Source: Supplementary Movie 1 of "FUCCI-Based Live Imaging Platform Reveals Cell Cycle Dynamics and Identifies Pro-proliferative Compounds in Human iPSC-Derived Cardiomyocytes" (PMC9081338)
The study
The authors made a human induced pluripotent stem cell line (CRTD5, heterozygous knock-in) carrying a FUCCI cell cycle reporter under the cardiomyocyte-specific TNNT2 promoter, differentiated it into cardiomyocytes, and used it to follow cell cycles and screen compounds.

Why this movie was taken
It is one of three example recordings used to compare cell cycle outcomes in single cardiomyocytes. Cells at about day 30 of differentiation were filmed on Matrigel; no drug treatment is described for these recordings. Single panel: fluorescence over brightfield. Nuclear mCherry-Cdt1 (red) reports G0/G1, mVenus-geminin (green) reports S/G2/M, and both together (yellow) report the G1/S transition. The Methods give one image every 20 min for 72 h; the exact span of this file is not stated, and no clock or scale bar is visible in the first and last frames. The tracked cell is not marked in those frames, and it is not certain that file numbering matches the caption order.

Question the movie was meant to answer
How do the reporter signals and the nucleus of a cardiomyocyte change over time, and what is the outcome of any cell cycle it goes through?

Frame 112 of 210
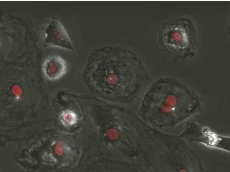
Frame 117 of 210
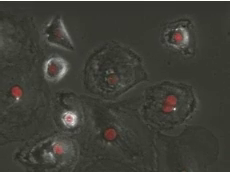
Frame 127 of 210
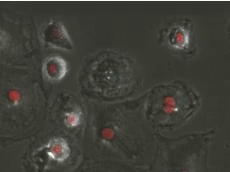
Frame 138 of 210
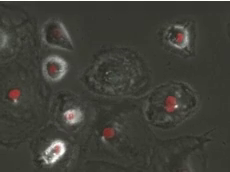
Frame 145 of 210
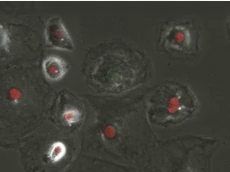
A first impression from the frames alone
One cardiomyocyte completes a reporter cycle without visible mitosis and keeps a single nucleus. Seen: nuclear mCherry-Cdt1 falls from about frame 106, a mixed signal follows, then weak mVenus-geminin alone (about 123-156). Cdt1 then returns in one round nucleus and is still rising at frame 210. The cell stays flat and spread, with no rounding, furrow or second nucleus. Known: a geminin-to-Cdt1 switch without nuclear division is how a FUCCI reporter would show endoreplication. Inference: the cell ends mononucleated and polyploid. This bears directly on the movie's question, but DNA content is not measured.

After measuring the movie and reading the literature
Heart cell cycles once without dividing its nucleus
One human heart muscle cell switches its cell-cycle colour from red to green and back to red without rounding up or splitting its nucleus, which is what the authors chose this movie to show and report as the cell becoming polyploid, although its DNA was not measured.

What is not shown comes first. DNA content and EdU were not measured in this cell and chromosomes are unlabelled, so polyploidy is inferred. Nuclear size was tested and fails as a proxy: 64 to about 80 pixels here, but 68 to 84 in a neighbour that never switched.

The event itself is real, in one cell. Red Cdt1 signal stays near 50 display units until about frame 105, reaches background by 121-125, and is still rising at frame 210. My first green index is contaminated by red, so I unmixed the colours. Green appears with falling red at 115-123, is near background at 124-138, clear at 139-162, and gone by about 172. Red is already back at 157-159 while green is near its high level, so no colourless gap occurs. The nucleus is single and round in the frames seen from 110 to 176, and the rounding halo never exceeds 0.011, against 0.428 in the dividing cell of Movie 2.

Of six cycles that I noticed in the three movies, this is the only one without a mitotic pattern. Three others clearly divide or binucleate. Two peripheral cells in Movie 2 lose green quickly and turn colourless, but near the frame edge. In the two principal mitotic cells red returns about 24 and 18 frames after green has gone. Green fades about twice as slowly here as in those cells: a modest difference. The overlap of returning red with green is the stronger sign of a skipped mitosis.

Endoreplication is the best explanation. Incomplete replication followed by a return to a G1-like state would look the same. A missed mitosis is unlikely.

The finding is not new. The caption names this file as a cardiomyocyte undergoing polyploidization. The Results describe mCherry rising before mVenus loss, a slow mVenus drop and no rounding, and the Discussion argues for polyploidy by G2 arrest. Figure 2D plots five such cells and appears to show this one. The other figures and supplements viewed give fixed-population ploidy, not DNA in filmed cells. Mitosis-free FUCCI cycles are also described in drug-treated cancer cells (PMC5177773).

One mechanistic question stays open. The authors infer no activation of the anaphase-promoting complex, yet geminin loss normally needs it. This movie cannot test that.

Verdict: real, correctly read in outline, already the stated subject of the movie, and of low interest as a discovery.

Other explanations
(1) Incomplete S phase, then return to a G1-like state: the movie cannot separate it; about 15-20%. G2 exit after full replication (for example after DNA damage) is a cause of, not a rival to, a 4N outcome, and is untested. (2) Brief mitosis with slippage or re-fusion between frames: against it, no halo, a continuous nuclear outline in every frame 146-174, no colourless gap; under 5%. A mitosis during 124-138, when both signals are weak, is also unlikely: frames seen every 2-3 show a flat cell with halo below 0.005. (3) Bleaching, focus or display artefact: against it, neighbours stay red over the same frames; under 2% for the red dip, more for the exact green profile. (4) A second nucleus hidden above or below: one round nucleus to frame 210; under 3%.

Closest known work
PMC9081338 (opened): the source and nearest; same movie, event and interpretation, plus n = 5 and durations. Nothing is left as new in the event itself. PMC5177773 (opened, passages): drug-treated ovarian cancer cells change red to green twice without mitosis with fourfold nuclear area; same reporter logic, different cell, drug-induced. PMC4414935 (opened, passages): H2B-mCherry/eGFP-anillin cardiomyocytes; states that anillin separates division from endoreduplication and binucleation; H2B-mCherry did not track DNA content. PMC13761616 (opened, passages): TNNT2-FUCCI hiPSC cardiomyocytes; says FUCCI and Ki67 do not distinguish cytokinesis from multinucleation or polyploidization. PMC12871375 (seen only as a search result, a check did not add to it): p21-driven G2 exit and endocycling in breast cancer cells.

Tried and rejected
Against my first reading: (a) the first green index is contaminated by red; unmixing shows green near background at 124-138 and errors up to about 0.4 late. (b) Green loss is only about twice as slow as in mitotic cells, so 'abrupt versus slow' was too strong. (c) The halo measure has a high baseline in Movie 3. Nuclear area as a ploidy proxy: rejected, a neighbour changed as much. Integrated red as a DNA proxy: rejected, the reporter is cell-cycle regulated and still recovering. Candidate repeats: Movie 3 upper cell furrows at frame 44, a division; Movie 2 left cell loses green between 126 and 128 with bright edges and an indented bridge-like outline by 134, mitotic-looking; Movie 2 upper cell is green at 178, out of view or colourless at 180, faint red by 200, mitotic-looking but at the edge. None repeats the finding. A literature search on APC/C-Cdh1 in endocycles gave nothing directly on point.

